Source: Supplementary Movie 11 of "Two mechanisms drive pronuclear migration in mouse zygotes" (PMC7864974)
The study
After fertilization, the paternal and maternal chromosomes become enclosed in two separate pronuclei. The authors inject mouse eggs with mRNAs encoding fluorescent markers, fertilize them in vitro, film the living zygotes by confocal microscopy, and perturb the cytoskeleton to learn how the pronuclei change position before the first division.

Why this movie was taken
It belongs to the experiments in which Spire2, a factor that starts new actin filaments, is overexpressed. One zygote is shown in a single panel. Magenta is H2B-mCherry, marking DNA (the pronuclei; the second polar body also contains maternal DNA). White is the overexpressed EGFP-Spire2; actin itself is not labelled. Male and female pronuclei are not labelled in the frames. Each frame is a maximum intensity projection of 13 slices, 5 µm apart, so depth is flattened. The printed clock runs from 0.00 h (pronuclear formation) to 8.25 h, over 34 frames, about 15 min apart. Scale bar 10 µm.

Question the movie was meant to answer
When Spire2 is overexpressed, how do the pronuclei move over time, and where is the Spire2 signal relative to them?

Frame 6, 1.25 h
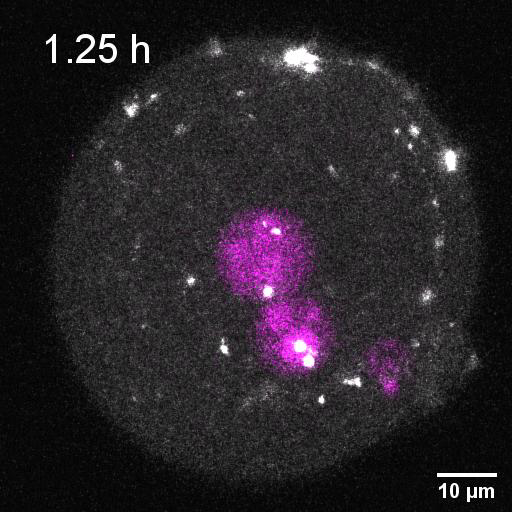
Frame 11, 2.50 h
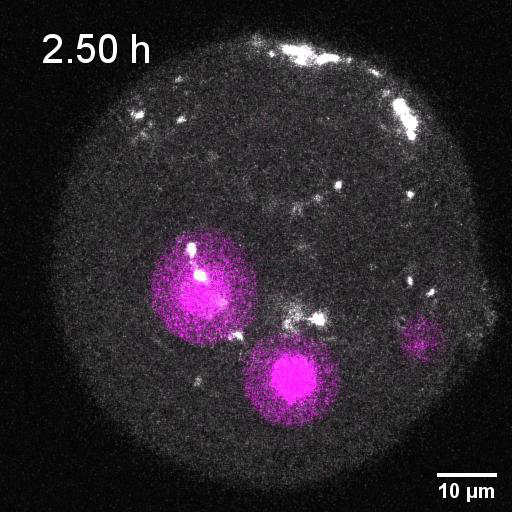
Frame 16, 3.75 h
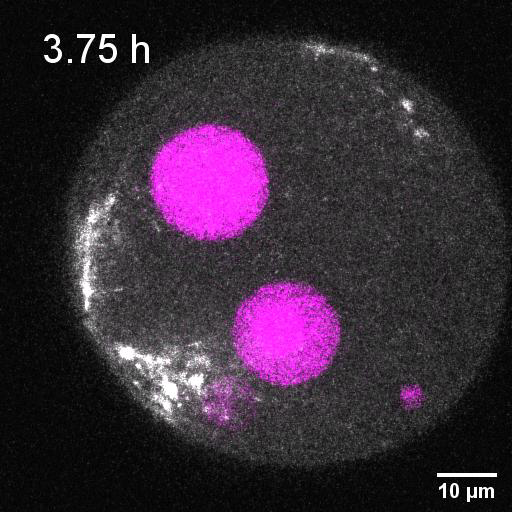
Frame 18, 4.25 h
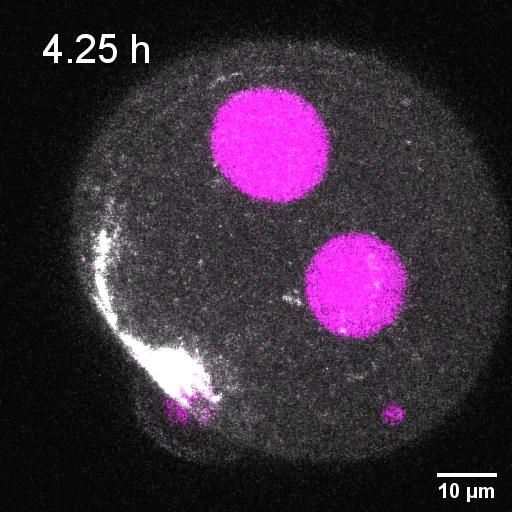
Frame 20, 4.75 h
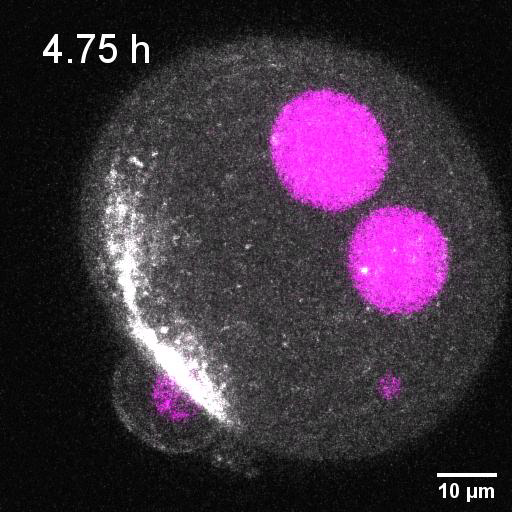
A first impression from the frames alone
The 'new' Spire2 domain may be an existing patch that comes into profile, not one formed at reversal. Seen: a Spire2 cluster lies next to the smaller pronucleus from 1.75 h. It becomes a diffuse speckled cloud by 2.75 h, an elongated streak across the smaller pronucleus at 3.00-3.25 h, then merges into the cortical arc and mass by 3.75-4.00 h. It stays on the same side of the polar body DNA as that DNA crosses the cell. Inference: it may be a face-on cortical patch beside the polar body that already existed before the reversal, and that looks like a bright line once edge-on. Then Spire2 did not switch sides in response to nearby pronuclei. Real growth is still likely, because the domain becomes far brighter than the cloud, and the old cortical clusters do fade. An alternative is an internal vesicle cluster moving out to the cortex.

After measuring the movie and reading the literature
New Spire2 patch grows behind turning pronuclei
In one mouse zygote overexpressing Spire2, a small existing Spire2 cloud runs into the bright cortical patch that appears as the pronuclei turn back, but the patch holds several times more signal than the cloud; whether the cloud seeded it, and whether the egg rolled, are untested.

Two things could not be established. A flat projection every 15 min cannot show that the cloud itself becomes the cortical band. And I cannot show that the egg rolled: my first rotation fit looked good, but its control failed.

The question is whether the 'new' Spire2 domain at the pronuclear reversal is an old patch turning into profile. This concerns one zygote; the paper reports five that bounced back 'coinciding with a new Spire2 enrichment event', and none of the four other movies I opened shows a reversal with a second domain.

The description is right. A Spire2 cluster beside the smaller pronucleus becomes a diffuse cloud by 2.75 h, a streak at 3.00 h, and joins an arc on the lower-left cortex at 3.25 h.

The later domain is much larger than the cloud. Depending on threshold and on which cloud frame is used, it holds about 5.5 to 28 times the cloud's signal; the sector alone rises between 3.3- and 13-fold from 3.00 to 4.00 h. Bright area grows more than fourfold. The left part of the band has no visible precursor: its box reads 3, 0, 4, then 6,588 by 4.00 h, starting while the larger pronucleus is near that cortex. Old clusters fade, beginning while still in place. From 2.50 to 3.00 h the cloud barely moves while polar body DNA shifts about 9 µm, so it is not simply carried along; later both move left.

Evidence on rolling conflicts. Polar body DNA crosses the cell, and a tethered polar body should carry its cortex. A rigid rotation fits it and the small DNA dot, but turned or time-reversed dot paths fit nearly as well. The upper-right cluster stays within 4.9 px RMS, against 15.1 px under the roll, and clusters artificially turned by 120 degrees fit better than the real ones. Polar body brightness is also no fixed yardstick: it dips, then rises severalfold. About 15 µm of depth lies outside the slices, so a hidden patch remains possible.

I favour real new enrichment, into which the cloud may merge (about 65%), over a pure viewing effect (about 15%). That is the paper's own claim. What remains is a possible seed, in one zygote, untested; Supplementary Fig. 5b could not be seen. Depth-resolved data or photoconversion of the cloud would decide it. Cause and mechanism of the turn were not tested.

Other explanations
R1. Only a change of view of an existing patch, about 15%. For: polar body DNA crosses the cell; from 3.00 h the cloud and polar body both go left; part of the depth is unsampled. Against: 5.5-fold or greater excess over the cloud, growing area, empty left limb before 3.25 h, cloud not moving with polar body at 2.50-3.00 h.
R2. Internal vesicle cluster moves outward and seeds the cortical domain, about 15%, compatible with the best reading. For: cloud nearly still at 2.50-3.00 h; streak meets the arc. Against: no depth; cloud too small to supply the whole band.
R3. Cloud dissolves, unrelated domain forms, about 5-10%. For: cloud box falls from 3,276 to 1,356 before the rise. Against: streak and arc are spatially joined.
ROLL (a separate question, about 50%). For: polar body DNA moves about 38 µm and, if tethered, must carry the cortex (established knowledge plus inference); the dot turns back at the limb. Against: the two-object rigid fit (cost 4.8) is not specific, since turning the dot path by 30-330 degrees gives 4.8-8.4 and time reversal 7.8; only mirrored paths are clearly worse, 15.2. Adding the real upper clusters raises cost to 36.3, while clusters turned by 120 degrees fit better, 10.3; the upper-right cluster is nearly still at 4.9 px RMS, against 15.1 px under the roll. A rigid whole-egg roll is therefore not demonstrated.
R4. Frame artefact: clock and cytoplasm are continuous; no splice seen.

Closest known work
PMC7864974 (source, opened) is nearest: same event, called a new Spire2 enrichment, in five zygotes. Left as new: only the preceding cloud and its possible link to the domain, in 1 zygote, with seeding untested; subject to the unseen Supplementary Fig. 5b.
PMC2746308 (opened at passages): sperm chromatin induces a cortical actomyosin domain and cone in mouse eggs; no Spire2 or reversal.
PMC8713988 (opened at passages): shape change and cytoplasmic movement in mouse zygotes; no Spire2 in the passages read.
PMC4725770, PMC3128265: search results only, not opened.

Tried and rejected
Two-object rotation fit as proof of rolling: withdrawn after its control. It had 14 parameters for 24 coordinates. Four- and five-object fits: 7-18 px RMS, but turned clusters fit as well or better. Cloud co-rotation: real 14.5 px, time-reversed 21.0, mirrored 23.0; not decisive. Single 12-fold rise: replaced by a threshold range. Polar body DNA as a constant reference: rejected, it rises about fourfold later. A check printed nothing and was rewritten in a check. Automatic polar body segmentation merged with the pronucleus at 3.25-3.50 h; 3.50 h has no position and 3.25 h was hand-adjusted.

